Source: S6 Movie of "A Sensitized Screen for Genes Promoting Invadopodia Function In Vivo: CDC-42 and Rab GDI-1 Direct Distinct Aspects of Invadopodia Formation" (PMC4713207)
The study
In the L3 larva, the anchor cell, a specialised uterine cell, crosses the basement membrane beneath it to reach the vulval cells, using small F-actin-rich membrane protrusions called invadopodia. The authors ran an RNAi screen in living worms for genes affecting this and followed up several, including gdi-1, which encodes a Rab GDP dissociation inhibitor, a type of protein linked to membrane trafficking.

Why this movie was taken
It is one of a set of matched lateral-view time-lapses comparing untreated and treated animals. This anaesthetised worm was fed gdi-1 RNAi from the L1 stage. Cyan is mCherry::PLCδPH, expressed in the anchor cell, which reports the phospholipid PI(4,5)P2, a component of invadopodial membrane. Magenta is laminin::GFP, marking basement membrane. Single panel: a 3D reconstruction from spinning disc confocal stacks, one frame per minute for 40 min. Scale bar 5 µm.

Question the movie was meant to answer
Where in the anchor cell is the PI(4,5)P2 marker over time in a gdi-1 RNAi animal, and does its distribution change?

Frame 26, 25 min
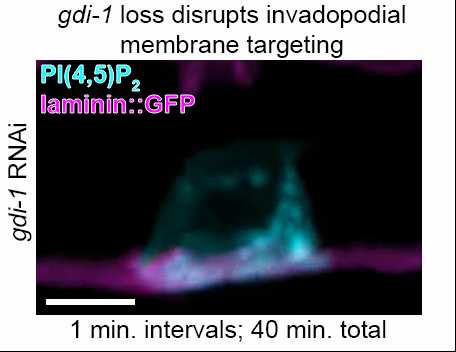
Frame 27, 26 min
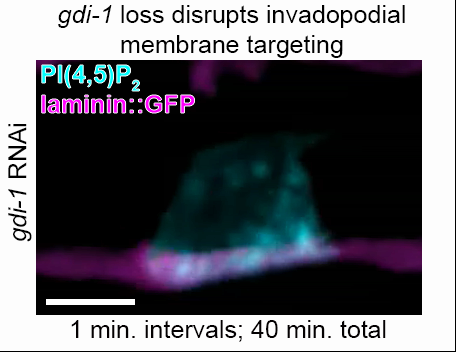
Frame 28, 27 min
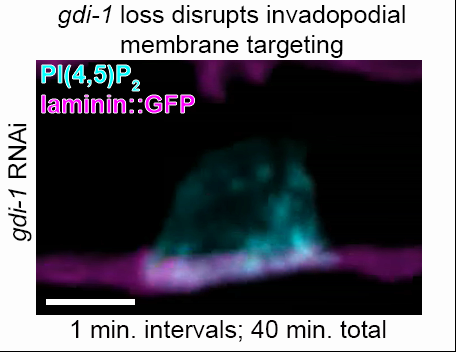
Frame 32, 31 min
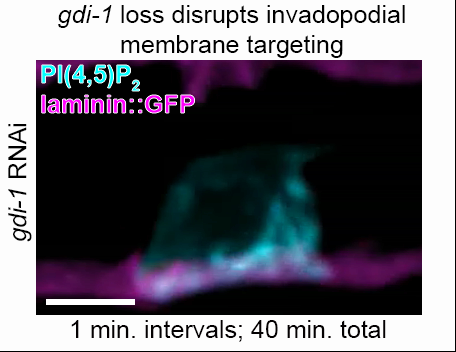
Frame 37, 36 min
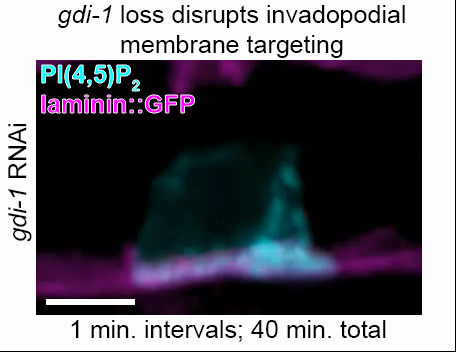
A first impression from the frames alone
A compact flank body turns into strands as a second basal PI(4,5)P2 focus builds. Seen: a mid-flank patch brightens at 27 min and is compact and clearly internal to the cell edge at 28-29 min. At 30-31 min it is replaced by strands tapering up from the base, while a basal focus beside them sharpens and spreads along the laminin. The basement membrane above the cell changes little, so turning is a weaker explanation than at 24 or 39 min. Inference: a large PI(4,5)P2-bearing compartment may have tubulated or released membrane toward the invasive face in one burst. If so, gdi-1 depletion would make delivery episodic and bulky rather than simply absent. Transfer is not seen, and folded lateral membrane changing shape would look similar.

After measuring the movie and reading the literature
Flank membrane blob reshapes beside a basal spot
In one worm with reduced gdi-1, a bright membrane-lipid blob on the side of the invading anchor cell dims and joins a strand to the base as a basal spot brightens, but this pairing is no commoner than chance across similar events, and a similar blob and strand are seen in the untreated worm.

First, what cannot be shown: no test here follows membrane from flank to base, and only one gdi-1 RNAi cell was filmed in this view. The one test of pairing that could be run came out against the reader's idea.

The anchor cell keeps most PI(4,5)P2-rich membrane at the face it pushes through the basement membrane. After gdi-1 RNAi more lies on the flanks and top. The reader saw a flank body turn into strands as a basal focus built, and suggested episodic delivery.

The core of the sighting is real, once. A mid-flank body brightens over frames 27-30 (26-29 min), peak 74 to 156, and is compact by frame 30. At frame 31 it dims to about 117 and is continuous with the base, while the basal patch brightens by 38 grey levels. The step is quiet: outline and laminin shift by the same 2 pixels.

Three parts fail. The body is not replaced: a peak returns at the same place by frames 33-34. The focus is not new: it exists by frames 26-27 and was rising while the body rose. And the gain at the focus, 19.8k, is matched by a 16.5k loss in adjoining basal membrane as well as by a 15.1k loss on the flank, so consolidation fits as well as delivery.

Counting tests the pairing. In this movie 8 flank bodies dimmed by over 20%; basal signal below rose in 4, no more than in other body-frames (49%). Over four movies it rose in 5 of 19. The detector finds the reader's event but misses the wild-type one below. In favour of delivery, flank and base levels do anticorrelate over frames 25-39 (r = -0.71), though one-frame changes do not (r = -0.08).

In the one wild-type cell, a compact flank body becomes a strand above a round basal focus at frames 20-22 and is gone at 23; its peak falls 180 to 119 as the focus reaches 243, in a step with more motion. The lin-3 RNAi cell shows a body becoming strands, but basal signal rose in 0 of 9 dimmings there. The cdc-42 RNAi cell shows no such change. So the look of the event is not peculiar to gdi-1 loss.

The source paper already reports active but mis-targeted traffic to lateral and apical membrane; Fig 6A shows a wild-type flank body and Fig 8 draws gdi-1 membrane as flank patches. The event itself was not found there. A review describes lysosomal delivery in this cell; two original papers could not be opened.

Inference: ordinary reshaping of flank membrane beside an existing basal patch. Cause is untested.

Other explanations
1. Partial delivery from the flank compartment to the invasive face: about 10%. For: opposite changes in one quiet frame; the wild-type look-alike; endolysosomal recycling reported by the source. Against: pairing at chance level (4 of 8; basal mean up in 5 of 19 dimmings over four movies), body recovery, earlier rise of the focus, basal loss explaining the gain as well. Needed test, not possible here: photoconversion with 5-10 s 3D stacks.
2. View change or overlap of lateral plasma-membrane folds in the 3D projection as the whole cause: about 11%. For: base shape and laminin thickness drift from frame 25; depth cannot be separated; the paper assigns the flank signal to plasma membrane. Against: frames 28-31 have low frame differences and the 30->31 outline and laminin align. Needed test, not possible here: original stacks.
3. gdi-1-specific switch to episodic, bulky delivery: about 2%. Against: body and strand in the one wild-type cell; pairing at chance. Needed test, not possible here: event rates in several gdi-1 and control cells.

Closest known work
PMC4713207 (source, opened): same cell, marker and treatment; reports active, mis-targeted traffic and endolysosomal recycling; does not follow single bodies. What is left as new is only a description of one body's shape change. PMC7815685 (review, opened): lysosomal exocytosis delivers membrane to the anchor cell protrusion, citing Naegeli 2017; no gdi-1 dynamics. Not readable: Naegeli 2017, PMC5726793; the ID tried for the ADF/cofilin anchor cell paper. The source's reference 23 on endolysosomal recycling is known only through the source's summary, so prior description of such bodies is unchecked.

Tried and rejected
Repeated frames or saturation: no saturation; near-duplicates only at frames 1-5. Whole-cell motion as cause of 30->31: rejected. Flank dimming predicting basal gain: came out at chance, 4 of 8 in this movie and 5 of 19 in all; frame-to-frame r = -0.08. Limits of a check: it misses the S5 frame 20-21 event, counts any local maximum as a body (it marks 35 of 38 frames in S8) and has few events. A check registration of the cell returned zeros and was not used. An automated wild-type box slid onto the base and was replaced by local peaks. Brightness was not compared between movies, because display scaling may differ.

